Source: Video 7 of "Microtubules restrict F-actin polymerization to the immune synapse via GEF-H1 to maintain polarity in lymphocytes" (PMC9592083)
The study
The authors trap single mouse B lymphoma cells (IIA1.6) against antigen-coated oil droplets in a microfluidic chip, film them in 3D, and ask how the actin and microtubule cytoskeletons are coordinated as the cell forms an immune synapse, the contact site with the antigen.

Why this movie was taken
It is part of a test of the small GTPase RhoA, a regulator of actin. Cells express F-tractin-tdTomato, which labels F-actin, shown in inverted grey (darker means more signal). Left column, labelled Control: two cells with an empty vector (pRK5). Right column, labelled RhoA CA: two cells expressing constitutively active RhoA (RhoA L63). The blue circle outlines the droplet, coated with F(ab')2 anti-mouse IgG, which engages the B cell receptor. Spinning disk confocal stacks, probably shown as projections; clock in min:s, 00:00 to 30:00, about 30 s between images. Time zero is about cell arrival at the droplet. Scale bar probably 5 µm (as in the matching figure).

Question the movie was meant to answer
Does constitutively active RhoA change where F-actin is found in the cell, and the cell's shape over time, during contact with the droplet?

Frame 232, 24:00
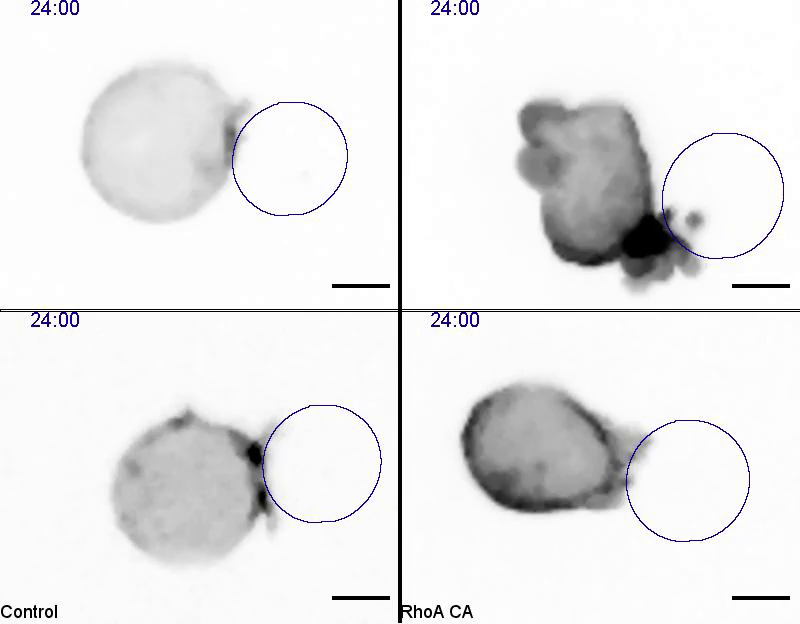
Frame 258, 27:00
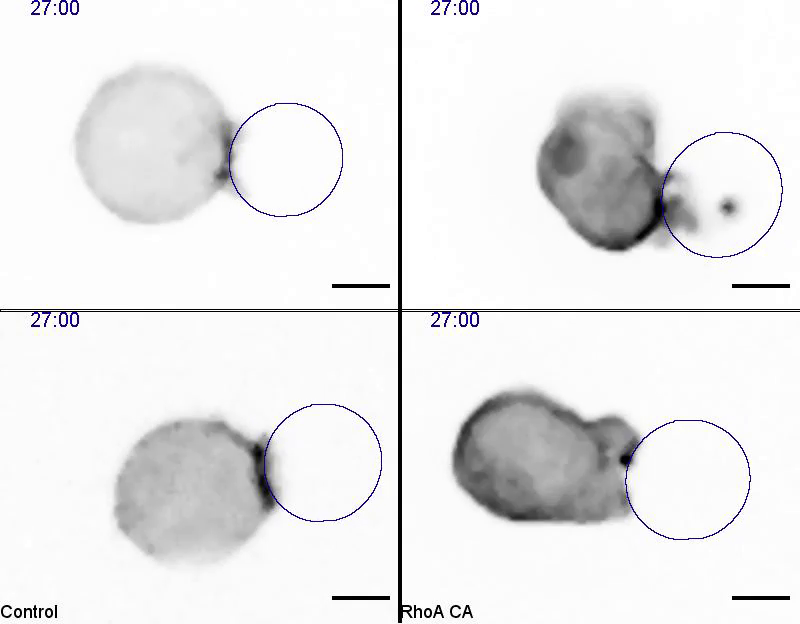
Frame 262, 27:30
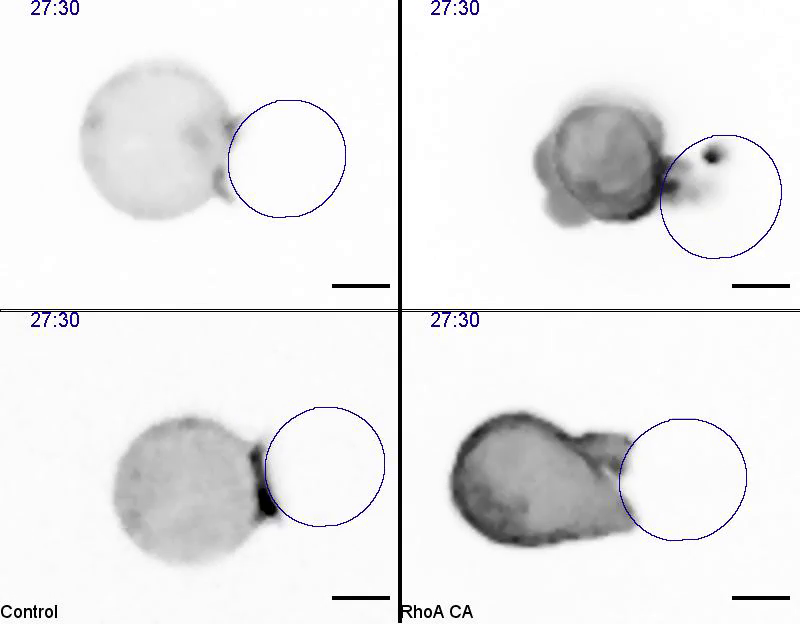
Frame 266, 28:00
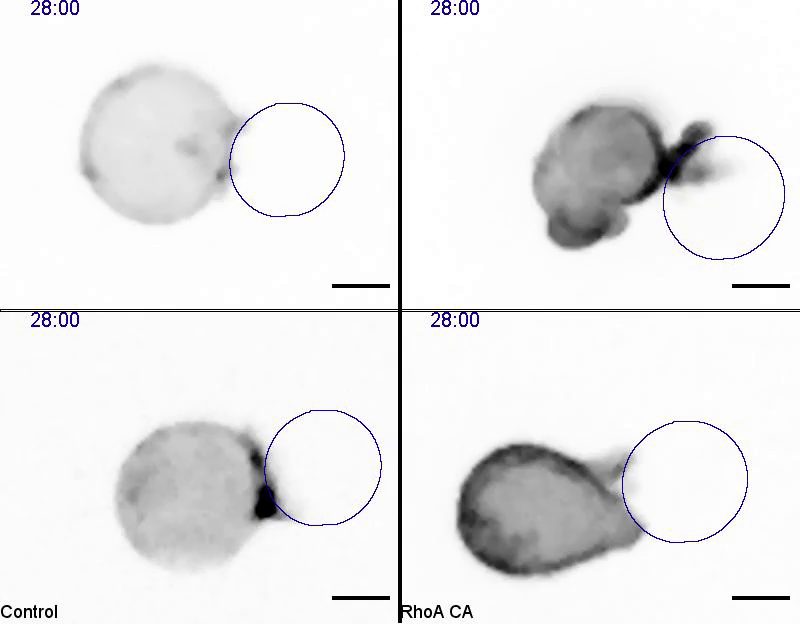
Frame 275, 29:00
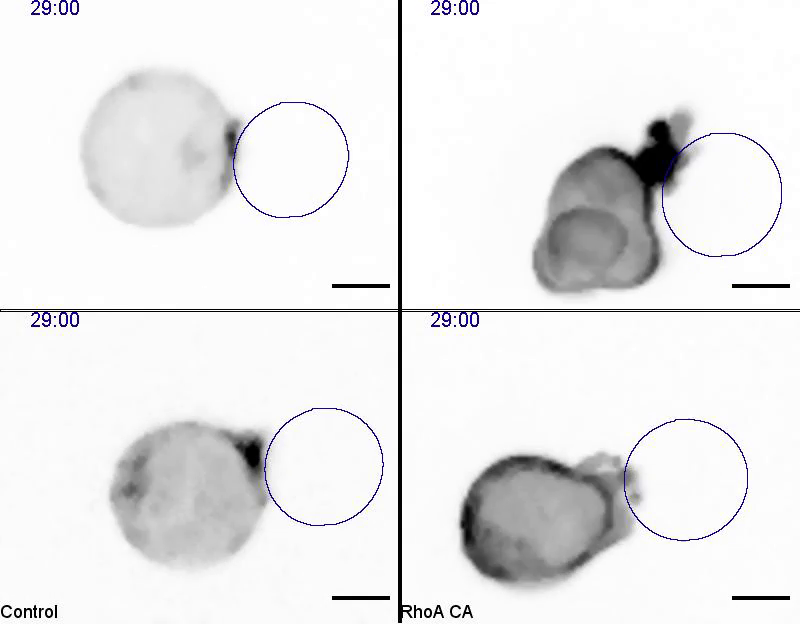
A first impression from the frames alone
A control cell briefly moves its dominant F-actin structure off the antigen contact and then regains it. Seen: a dense focus at one contact edge (24:30) is followed by a depleted synapse and a dense, curved protrusion on the neighbouring flank at 25:30; F-actin is back along the contact by 26:30. Inference: synaptic actin may be able to escape along the cortex, and confinement may be an actively restored state with failures rather than a fixed barrier. A temporary tilt of the contact is an alternative, but the droplet outline stays beside the cell while the protrusion points away from it.

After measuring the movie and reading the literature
A control B cell's actin briefly leaves the antigen
In one of five control B cells touching an antigen-coated droplet, the bright actin at the contact faded for under two minutes while a dense actin protrusion appeared on the cell's flank a few micrometres away, and then actin filled the contact again.

What cannot be tested comes first: no 3D stack, no sampling faster than 30 s, and no RhoA, GEF-H1 or microtubule signal. So the movie can show where actin goes, not why.

A B cell pressed against an antigen droplet keeps its brightest F-actin at the contact, chiefly as protrusions round the rim. In one control cell of five this fails once. The contact holds 0.90 of the bright edge actin at 24:30, 0.04 at 25:30, 0.27 at 26:00 and 0.86 at 26:30. Without any threshold, the contact sector loses 57% while the neighbouring flank gains about threefold. A stalk stands on that flank, its base about 20° outside the usual rim. Droplet position, cell size and interior signal stay steady, so drift, focus change or rescaling is a poor explanation. The observation stands.

Escape along the cortex is possible but not shown. Bright excess falls 72% at 25:00 before the flank brightens, and contact actin drops alone at 13:30 and 19:30: this favours collapse of one protrusion and growth of another. Yet contact plus flank signal dips only 35% and at 25:30 equals its 24:30 value, as a transfer would give, and a streak links stalk and contact. I put turnover at 58% and sliding at 28%. Active restoration is untested.

The other control cells speak against a general failure: 0 of 4 show a full displacement. Two of the four, in Videos 6 and 3, have one and two points with over a third of bright actin outside the rim, and the Video 6 cell shows changing sheets and flank arcs. A RhoA dominant-negative, nocodazole-treated cell in Video 8 makes a large flank sheet at 07:30-08:30, dispersed by 09:00. It is one perturbed cell and sets no rule.

The paper shows this cell in Fig 7A but skips these minutes. Fig 7D gives average distances of actin maxima, with some control cells many micrometres from the droplet. Fig 7-figure supplement 1 shows RhoA WT and DN cells at three times and measures shape only. The nearest known result that I opened is the T cell synapse with lateral protrusions and an actively sustained contact (PMC7049817); pulsatile mechanics are known in B cells (PMC6599028). What is left as new is one B cell case of near-complete, reversible displacement.

I conclude that this is a real, single event, most likely an extreme of normal rim turnover. A count over many control cells, in 3D and at faster sampling, would decide whether it is more.

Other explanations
1. The actin structure slides or spreads along the cortex and back (first reader's 'escape'). About 28%. For: stepwise peak on one side, streak joining base and contact, contact + flank sum the same at 24:30 and 25:30. Against: the sum dips 35% and bright excess 72% at 25:00; the brightest returning focus is at the opposite rim (-15°), although an upper-edge streak returns too. The further claim that confinement is 'actively restored' has no test in this movie.
2. Tilt, rotation or projection of a rim protrusion. About 9%. For: the paper analyses these cells on maximum z-projections, and the 3D data are not available. Against: droplet angle stays 10-12° and gap -3 to -7 px; projecting a 30° rim point to 52° needs about 63° of out-of-plane tilt (inference).
3. Focus, intensity, segmentation or splice artefact. About 2%. Against: steady core, interior and droplet.
4. Touching something unseen (debris, trap wall). About 3%. No brightfield channel, not testable.

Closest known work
Nearest: PMC7049817 (opened at passages). Same: T cell synapses have highly dynamic lateral protrusions and retractions, and contact symmetry is actively sustained. Differs: T cells, and no brief loss with return on a flank in the passages read. Left as new: one B cell case of near-complete, reversible displacement beside a droplet.
PMC9592083 (source, opened at passages): same cell and assay; distances of actin maxima averaged per cell, no time-resolved excursion.
PMC6599028 (opened at passages): pulsatile B cell synapse contractions about every 170 s and protrusive actin patches; forces within the contact, not flank protrusions.
PMC12936205 (opened at passages): outward actin waves inside planar T cell synapses.
PMC4523204 (opened at passages): transient early lamellal actin at the T cell-APC interface.
PMC3890291 (abstract opening only): lamellipodial protrusion at the T-B contact.

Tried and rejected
Periodicity: troughs at 13:30, 19:30 and 25:00 look about 6 min apart, but the autocorrelation has no peak there.
Threshold-free budget: run to separate turnover from transfer; ambiguous, and it weakened my first reading.
Fixed ±36° window: overcalls cells with wide rims (Video 6 DMSO median 0.63, 15 points; Video 3 median 0.77, 11 points). With a rim-adjusted window 1 and 2 points above 35% remain; with the fixed window the event looks less unusual than I say.
Video 8 RhoA WT + DMSO and RhoA DN + DMSO cells have little bright actin at the contact at all (on-contact shares 0.15 and 0.09, totals 1,496 and 4,720). They express RhoA constructs, so I do not count them as controls, but they do not show tight confinement.
Video 8 RhoA DN + nocodazole rim estimate failed (-33 to -18°), so its automatic list was dropped and only the visible event used.
Video 9 DMSO: small spots at the cell rear at 25:00-25:30 are not a displacement and were not counted.
Bright frames at gain 2 were uninformative; a check returned nothing and was rerun.

